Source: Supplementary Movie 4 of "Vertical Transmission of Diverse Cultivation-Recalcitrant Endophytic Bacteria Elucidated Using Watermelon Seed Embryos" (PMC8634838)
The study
The authors ask whether endophytic bacteria are carried inside watermelon seed embryos and passed to seedlings. They cut embryos out of dry stored seeds, remove the seed coat and the perisperm membrane, surface-disinfect the embryos again, and examine them by culture, microscopy and 16S rRNA sequencing. The main cultivar is Arka Manik; the cultivar in this movie is not stated.

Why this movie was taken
It is one of a series of live recordings of seed washes, seed-coat homogenate, perisperm, embryo sections and embryo homogenate. Here, razor-thin sections of re-disinfected embryos were soaked for 1–2 h in sterile filtered water and viewed unfixed. The text describes bright-field live microscopy of embryo sections, with high magnification (×1,000) in the methods; the caption does not give the optics. No stain or fluorescent marker is mentioned, so colours do not report a label. Single panel, with a printed clock running from 00:00:00 to 00:00:27, apparently seconds. No scale bar; the field is not stated to be fixed.

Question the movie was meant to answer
What particles are visible in and around the cut embryo tissue, and how, if at all, do they move?

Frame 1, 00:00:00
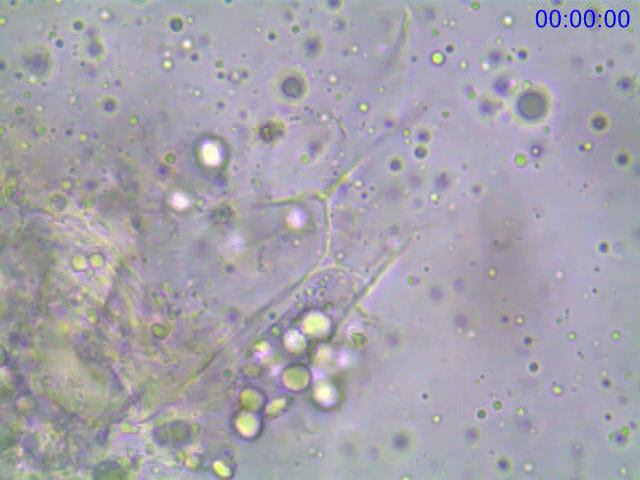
The embryo in a dry watermelon seed is mostly cotyledon, whose cells are packed with reserves for germination. Cucurbit cotyledons are known to hold oil bodies, which are triacylglycerol droplets coated with phospholipid and oleosin, and protein bodies containing phytate-rich globoids; starch is minor. After imbibition, enzymes normally mobilise these stores to feed the seedling. Here the razor has opened cells and an hour or two in water has rehydrated the tissue, so contents can escape before any such programme need have begun.

The cut edge is consistent with such spillage. Thin walls of neighbouring cells meet at a branched junction and run out as free ends into the water. One cell still holds a packed group of large, highly refractile globules, probably merged oil or swollen protein bodies, with fine granules in its rounded tip. The neighbouring spaces look paler, with only a few separate globules, while denser tissue behind holds granular contents. Many smaller round bodies lie in the water, bright or dark partly according to their focal depth.

The authors ask whether some of the smallest particles are endophytic bacteria. Oil bodies and bacteria overlap in size, and without a stain this still image cannot separate them. Motion is the next test: Brownian jitter would fit either, shared drift would indicate flow, and sustained, independently directed runs would favour swimming cells.

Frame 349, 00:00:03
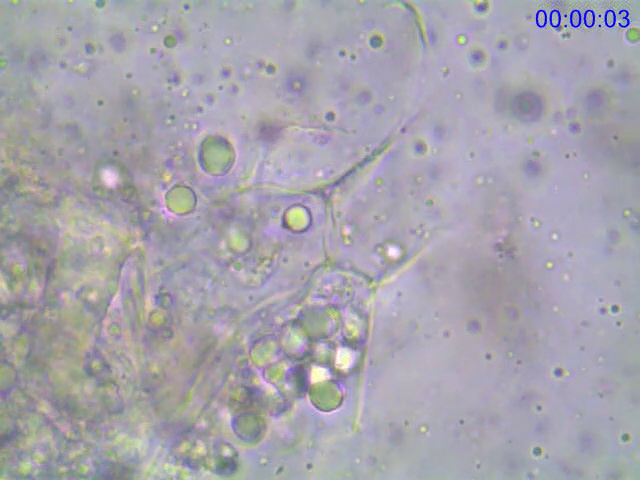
The cut edge keeps its large reserve bodies in place while the smallest particles around them shift. During the first two seconds, before the focus changes, the globules hardly move but many small bodies in the water wander, in differing directions and without shared drift. Their mean-square displacement grows in proportion to time and is smaller for larger bodies, as thermal agitation predicts. No sustained, directed run stands out, so swimming bacteria are not shown, nor excluded.

The fine granules in the packed cell's tip also jitter, but stay within a small range: over 0.6 s they move only about a third as far as free specks in the water. They are probably small oil bodies or other particles held in a remnant of cytoplasm, and bacteria could be caught there too.

The plane of focus then moves, so the globules' change from glowing spots to larger, sharp-edged discs is optical, not swelling. The new plane shows a wall along their water-facing side, ending freely below, so this cell still partly encloses its store. The globules press together yet keep separate outlines, so their surfaces probably resist fusion, as oleosin-coated oil bodies or membrane-bound protein bodies would. Their identity remains unproven without a stain.

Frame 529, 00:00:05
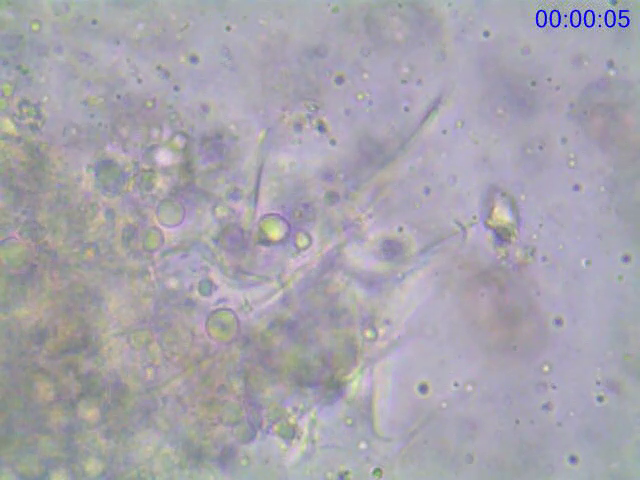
The cut cells turn out to be stocked through their depth. As the focus travels through the section, the packed globules pass out of the plane one after another and others appear behind them, including a pair in the neighbouring cell and single ones deeper in the tissue. The fading is therefore optical, and nothing shows the store being digested or released. That neighbouring cell also holds a patch of fine granules beside a globule, so even the paler spaces keep some contents.

Several globules, inside cells and loose in the water, go through the same sequence of bright spot, sharp disc, dark blur. Each acts as a small lens of higher refractive index than water, which suits oil or protein and does not separate them.

The granules are probably small oil bodies caught in remnants of cytoplasm, though bacteria could look alike. With the focus changing, particles that appear or vanish cannot be read as swimming, and no sustained directed run stands out.

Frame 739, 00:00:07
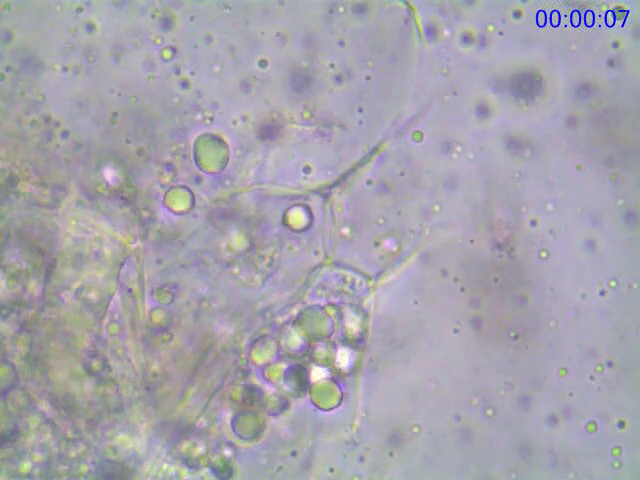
The cut cell has kept its reserve store in place. The focus first goes a little further, to where the pack is only a dim shadow, then reverses; the same globules in the neighbouring cells reappear, followed by the packed cell with its junction of walls. Recovery on refocusing confirms that the earlier fading was neither release nor digestion.

At the far turn of the focus, a large refractile body with a tail of granules comes sharp in the water just beyond the free wall end. It keeps its place while nearby specks change, so it is probably spilled cell contents held together by cytoplasm or caught on the wall, not freely suspended.

Bright, crisp and dark globules sit side by side in the packed cell, so they lie at several depths, and some apparent contact may be overlap. Fine granules still fill the cell tip between wall and globules, and the neighbouring cell's granular patch comes back beside its globule. Both are probably cytoplasm remnants holding small oil bodies, though bacteria among them cannot be excluded.

Different free particles come into view at each depth, so swimming remains untested here.

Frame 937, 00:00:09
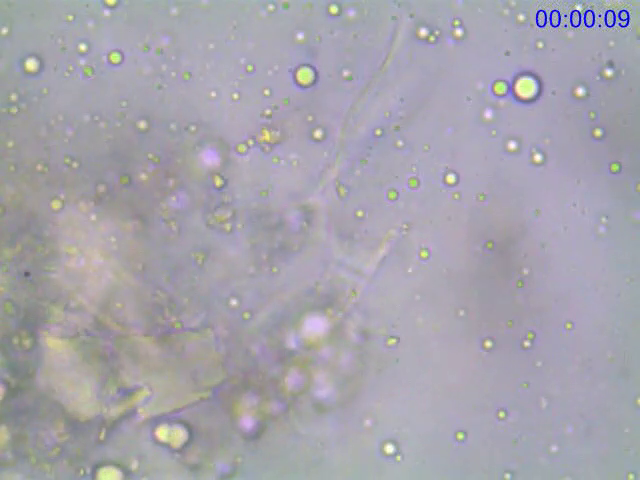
The cut cells have shed many reserve bodies that lie in a limited band of depth beyond the packed cell, which blurs as the focus continues past it. Dozens of free round bodies sharpen over a short range of focus, then nearly all blur when the focus overshoots and return close to where they were. Oil would gather toward the coverslip and protein bodies toward the slide, so such a band could be a sorting effect, but the direction of focus is unknown.

Their sizes grade from large globules to specks and most look spherical, which favours droplets or protein bodies over rod-shaped bacteria; the smallest stay ambiguous. Over about a second the brighter bodies that can be matched shift by a little less than their own width, so they are jittering, not stuck fast. The large globule and its small neighbour stay together, and there is no strong flow and no evident swimming.

Two globules at the tissue edge stay joined without merging, suggesting surfaces that resist fusion. The straight-edged sheet beside them is probably a torn piece of cell wall.

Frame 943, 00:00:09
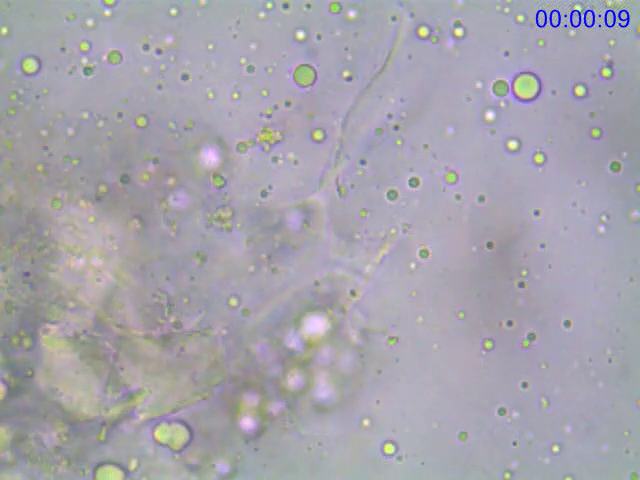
The reserve bodies shed from the cut cells stay almost where they were, while a small focus shift turns many from bright spots to dark discs with pale rims. Smaller bodies darken first and the largest globule stays bright. Small spheres focus light over a shorter distance, so size alone could produce this order. But some bodies of similar size still glow beside darkened ones, so they also lie at different depths within the band.

Several small bodies shift slightly in different directions while the large globule hardly moves, which fits Brownian jitter rather than flow. Tiny dark specks sharpen beside the free cell wall; they could be small oil bodies or bacteria, and their appearance with refocusing is not evidence of swimming.

Near the wall, two irregular clumps of granules hold together, probably oil bodies stuck in cytoplasm remnants. The packed cell keeps its globules.

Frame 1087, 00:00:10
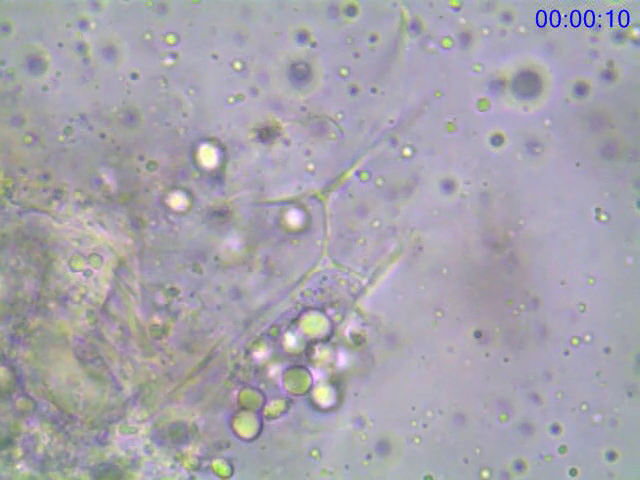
The cut cell keeps its globules in place while small bodies in the water wander, and a steadier focus makes the contrast easier to judge. After the plane swings back to the packed cell, focus holds for most of a second: the globules keep their arrangement, while several free bodies beside the tissue shift by about their own width or less, in different directions. That fits Brownian jitter; no particle makes a sustained run, though such a short view could miss slow or rare swimmers.

Two globules now sharp together at the pack's end share a contact, and one looks flattened and angular. They probably do touch, and are soft enough to deform without fusing, which suits coated oil or swollen protein bodies. The lumpy oval body beside them is less uniform, perhaps a protein body with inclusions or a cluster of oil bodies.

Fine granules in the cell tip jitter more than the surrounding dense tissue but remain caged, moving only some 40% as far as free specks over the same 0.6 s. A gel-like cytoplasm remnant or the crowding wall and globules could hold them. Nothing in that motion separates small oil bodies from bacteria. The joined pair at the tissue edge fades only by defocus.

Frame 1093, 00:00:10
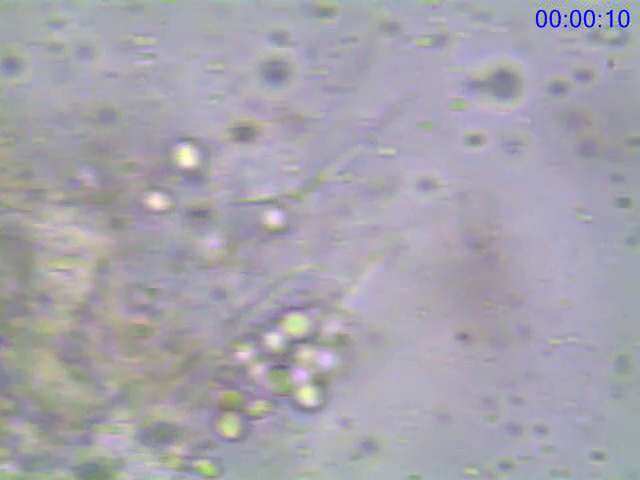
The cut cells and their spilled reserves do not visibly change here; the whole preparation is carried sideways together. The packed globules, the single ones in neighbouring cells, the branched walls and the free bodies in the water all move the same way by similar distances. A current in the water would sweep loose bodies past the anchored tissue, so the microscope stage was probably moved. The pack keeps its arrangement, and the large free globule still has its small neighbour beside it, so nothing has been released or merged.

The smallest particles are now drawn out into short streaks parallel to that movement. This is motion blur, and they should not be read as rod-shaped bacteria or swimming tracks. The same blur hides the fine granules in the cell tip, so their loss from view is not dispersal. Jitter and swimming cannot be judged over this interval, and whether any of the specks are bacteria stays open.

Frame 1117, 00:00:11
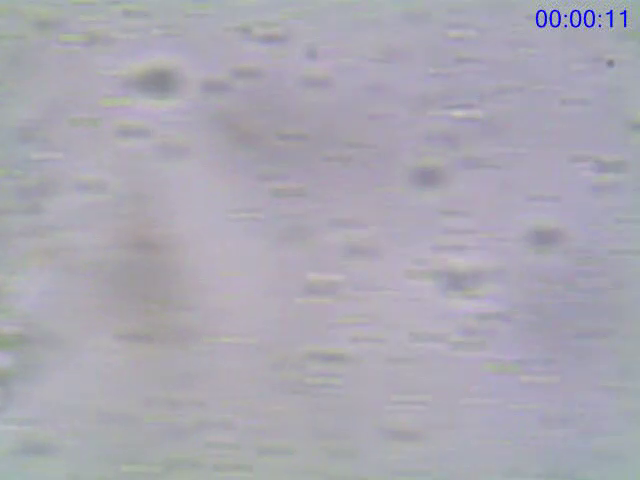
The embryo section and the water around it are still being carried together, and the view now reaches open water beyond the cut cells. The packed globules keep their arrangement until they leave the field, and the large free globule crosses it by the same distance as the blurred material near the tissue. Loose and anchored bodies moving in step supports the stage movement I inferred earlier and gives no sign of a current.

Beyond the tissue, the water holds many small bodies, a few larger globules and at least one irregular clump. The larger ones are probably reserve bodies freed by the razor or during the soak, which could have scattered this far by handling and mixing. The clump may be oil bodies held together by cytoplasm remnants.

The smallest could be oil bodies or bacteria. All are smeared into parallel dashes of similar length, so neither rod shape nor swimming can be judged until the movement stops.

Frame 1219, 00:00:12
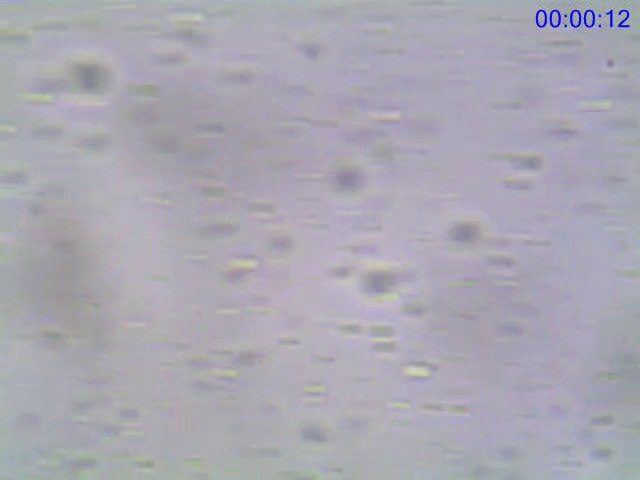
The reserve bodies spilled from the cut cells hang in the water as a crowded suspension, and the stage rests for most of a second before moving again. During that rest the dashes resolve into mostly round bodies, confirming motion blur. The largest globules hold position while many smaller bodies shift slightly in different directions, the size dependence expected of Brownian motion. There is no shared drift, and no sustained run stands out, though so brief a view could miss slow or rare swimmers.

One small cluster stays joined while its bright and dark members change places, so it is probably tumbling thermally. Such tumbling needs no flagella, and the cohesion suggests oil or protein bodies that stick without fusing. An elongated blur resolves into two neighbouring spots, a warning against calling it a rod.

The mostly smooth, graded spheres favour storage bodies; the tiniest specks could still include nonmotile bacteria. The renewed streaks run parallel as the large globules shift together, so stage movement again hides individual motion.

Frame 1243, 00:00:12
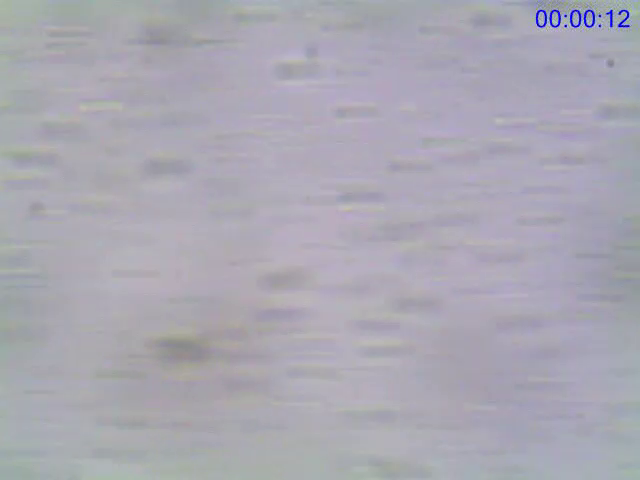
The spilled reserves show no visible change of their own; the stage is carrying the whole suspension past the lens, now faster. Three large globules cross with their mutual arrangement intact, one still beside its small neighbour, until they leave the field. Small bodies, globules and a newly entering dark clump quicken and slacken together, which fits a hand-moved stage. A uniform current is harder to exclude now that no anchored tissue is in view, but earlier the tissue moved in step too.

The clump is dark and uneven within a diffuse haze, and crosses without visibly breaking up. Blur hides its make-up: it could be a large globule with smaller bodies around it, a scrap of cytoplasm or cell wall holding reserves, or an aggregate that includes bacteria.

A few specks that stay put against this movement are dirt in the optics, not attached or swimming cells. The longer parallel dashes are motion blur, so rod shape, jitter and swimming cannot be judged, nor does the paler field mean fewer particles.

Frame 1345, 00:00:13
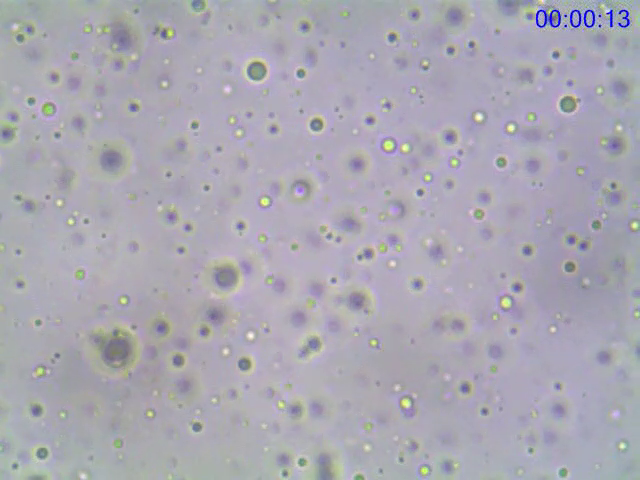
The spilled reserves now rest in still water, and thermal jitter is the only particle motion I can recognise. Once the stage stops, the dashes shorten again to mostly round bodies. Over the next second large globules barely shift, while many smaller bodies wander by about their own width in differing directions. Mean-square displacement rises in proportion to time and falls roughly as one over diameter, as passive diffusion predicts. None makes a sustained run; swimmers crossing at about 10 µm/s or more would stand out, but slow or rare swimmers and nonmotile bacteria remain possible.

The dark clump resolves into one large globule with several smaller bodies around its rim. They stay close to it but not fixed: a bright body at one side works around the lower rim, another near the top slides along and shows a darker companion, and the largest attendant moves slightly away and back. They may be weakly held without fusing, as coated oil or protein bodies might be, or may simply overlap at other depths; attached bacteria cannot be ruled out.

A smaller cluster nearby changes orientation as one member moves around the other, which fits thermal tumbling. Some bodies switch between dark and bright-centred while neighbours do not, probably because they drift individually in depth.

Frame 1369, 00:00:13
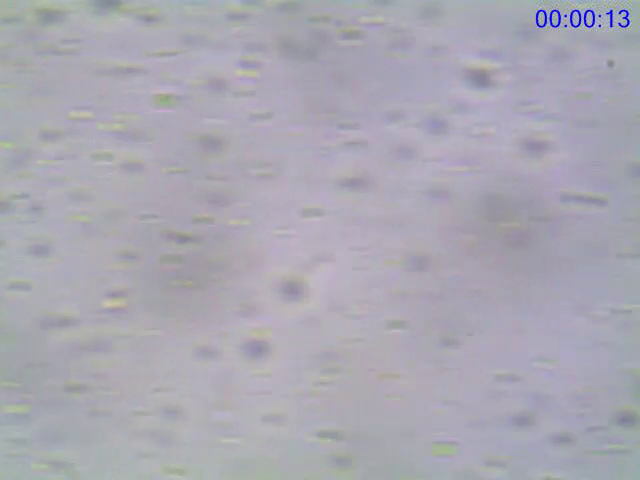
The spilled reserves show no change of their own; the stage is moving again, and a fresh part of the suspension comes into view. The globule with its attached small bodies, the other globules and the specks all travel the same way until they leave. Dashes lengthen until single bodies are barely recognisable, then shorten as the movement slows. Broad dim shadows, probably large reserve bodies or tissue scraps far out of focus, move along with them. Bodies at different depths travelling together fits a moved slide better than a current, which should slow near the glass.

The new water still holds many small bodies and several globules, so the cut cells' contents are scattered widely, probably by handling.

One dark dash is longer than its neighbours and slightly tilted. It could be an elongated particle, a row of stuck bodies or even a rod-shaped bacterium; blur prevents a choice. Swimming and jitter cannot be judged here.

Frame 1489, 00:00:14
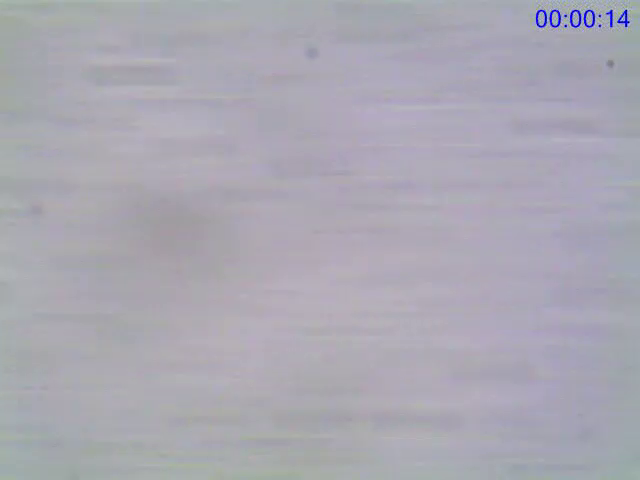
The spilled reserve bodies again only jitter in still water. Once the stage stops, the tilted dark dash I thought might be a rod resolves into two neighbouring round bodies. Their gap first narrows slightly, then widens to beyond its starting value, and one fades from focus while the other stays dark. They are therefore not firmly stuck and are probably diffusing independently, in depth as well as sideways.

Larger globules barely shift while many smaller bodies wander in differing directions, as thermal motion predicts. A bright and a dark body that remain close together change their relative positions, probably tumbling as a loose cluster. One small body turns from bright to dark while others nearby keep their contrast, so it has probably drifted in depth.

The abundance of smooth, graded spheres still favours oil or protein bodies. One tiny speck looks elongated and seems to change its angle with little travel; it could be a nonmotile rod-shaped bacterium or two touching droplets. No sustained run stands out. Stage movement then resumes faster, smearing the suspension into long streaks that hide any individual motion.

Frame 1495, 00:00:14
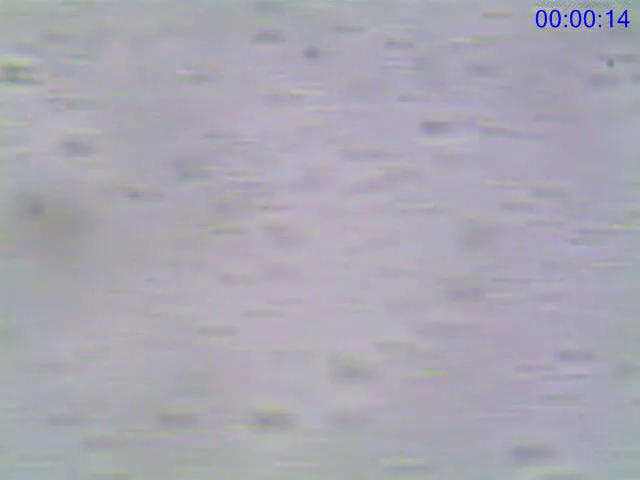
The spilled reserves show no change of their own; the stage is slowing, so a new stretch of the suspension becomes readable again. Long faint streaks shorten into separate parallel dashes, and a broad dim shadow, probably a large globule or tissue scrap far out of focus, shifts along the same axis. Three specks that stay put are the dirt in the optics noted earlier, not attached cells.

Blur lengthens a body only along the travel, so the dashes' width still hints at size, though defocus widens it too. Broad smears lie among many thin ones, so this water probably holds the same graded mixture of oil or protein bodies, scattered well away from the cut cells by handling.

One thin dash tilts beside a darker body. The earlier tilted dash proved to be two round bodies, so this one should not be called a rod. Jitter and swimming cannot be judged until the movement stops.

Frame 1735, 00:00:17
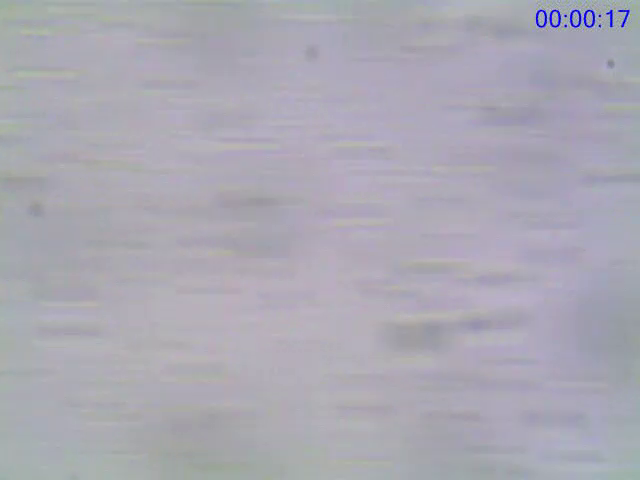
The spilled reserves remain a crowded, stable suspension, and the stage carries the view to two further patches of it. When each comes to rest, the dashes resolve into mostly round bodies, confirming the graded mixture I expected. In each pause the largest globules hold position, while many smaller bodies shift in differing directions, again fitting Brownian jitter, with no sustained run.

In the first pause, two touching bodies swing together from upright to oblique and come into the same focus, and a much smaller one arrives at the end of the row; all keep separate outlines. Staying together while they turn suggests weak adhesion. Oleosin-coated oil bodies are known to resist fusion, which could explain the outlines, though bodies at different depths may only overlap. An apparently elongated particle becomes a blurred body with separate dark specks nearby, so it is not good evidence of a rod.

In the second pause, a mid-sized globule turns from dark to bright and back toward dark while some neighbours stay dark, probably by drifting a little in depth. Stage movement then smears everything again; nonmotile bacteria among the specks remain possible.

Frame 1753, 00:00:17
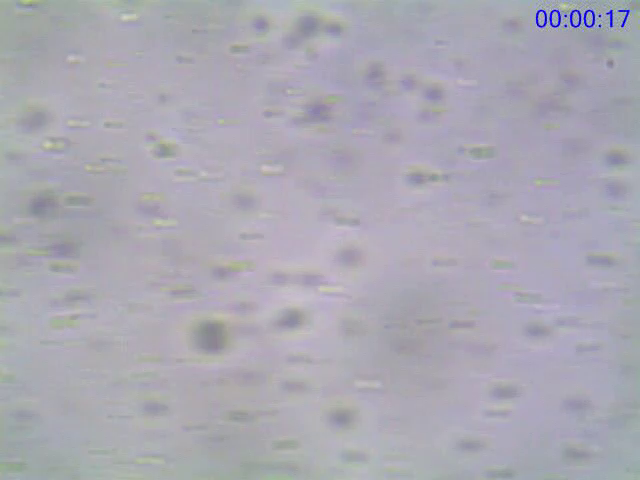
The spilled reserves show no release, merging or swelling here; the suspension keeps its make-up while the stage slows without fully stopping. The largest globule and the dark body beside it travel together with their spacing nearly unchanged, and a broad out-of-focus shadow covers a similar distance. Such shared travel at different depths again favours a moved slide over a current.

As blur shortens, larger bodies regain round outlines, while the small ones remain parallel dashes of similar length, so rod shape still cannot be read from them. One long smear becomes two neighbouring bodies, and another a body with a smaller one beside it. A loose group resolves into a larger globule with several smaller bodies around it and crosses together. They may be oil or protein bodies that stick without fusing, although some could simply overlap in depth. Jitter and swimming still cannot be judged, and bacteria among the smallest specks remain possible.

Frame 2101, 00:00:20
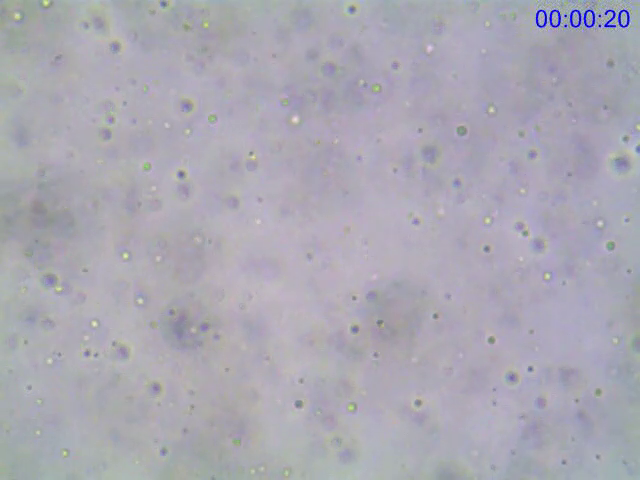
The spilled reserves fill a considerable depth of water, and they may be partly sorted by size within it. Once the stage stops, the dashes become round bodies again, and then focus travels through the suspension. The largest globule, already a dark disc with a pale halo, fades to a dim shadow almost without moving sideways, so its fading is optical rather than dissolution, and there is no appreciable flow.

Many mid-sized globules blur with it, while the bodies sharp at the new depth are mostly small. Large oil droplets would rise, and large protein bodies sink, faster than small ones, which jitter keeps dispersed. That could explain the difference, but the focus direction is unknown, so the two cannot be separated.

Dark and bright specks sharpen over the globule's shadow and change from moment to moment. They could be free bodies at another depth, loosely attached ones, or bacteria. Different particles enter focus throughout, so individual paths cannot be followed reliably, and no sustained run stands out.

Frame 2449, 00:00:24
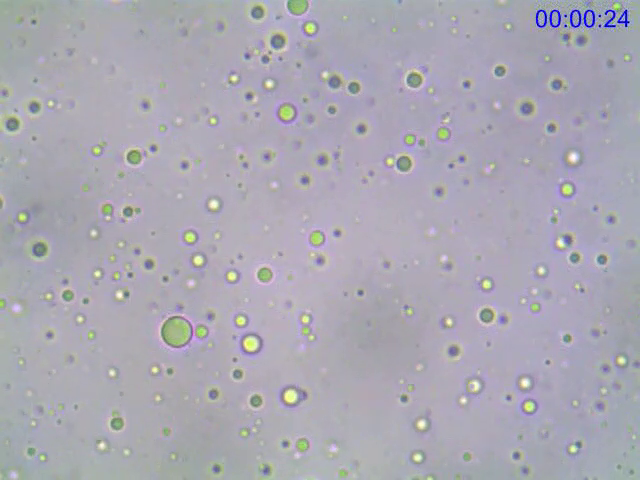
The spilled reserves stay suspended without visible release, fusion or breakdown, and the larger bodies crowd one part of the water's depth. Focus first moves a little further from them, then reverses: the largest globule returns from a dim shadow to a sharp disc almost where it was, and many mid-sized globules sharpen near its plane. This strengthens the case for partial sorting by size. They do not all sharpen together, though, and small bodies occur here too, so any sorting is loose.

A second broad shadow behaves oppositely, gaining outline on the outward focus and fading on return, so a large body or tissue scrap probably lies on the far side.

On the way back, a small body over the globule's upper rim and a short chain beside it come sharp before the globule does, then fade as it sharpens. So at least these specks lie at other depths, though close to its surface they could still be loosely attached. In focus, the globule itself looks smooth and uniform. That suits an oil droplet better than a protein body with globoids, without proving it. A small body beside it stays unmerged. Refocusing still prevents following specks, so swimming remains untested here.

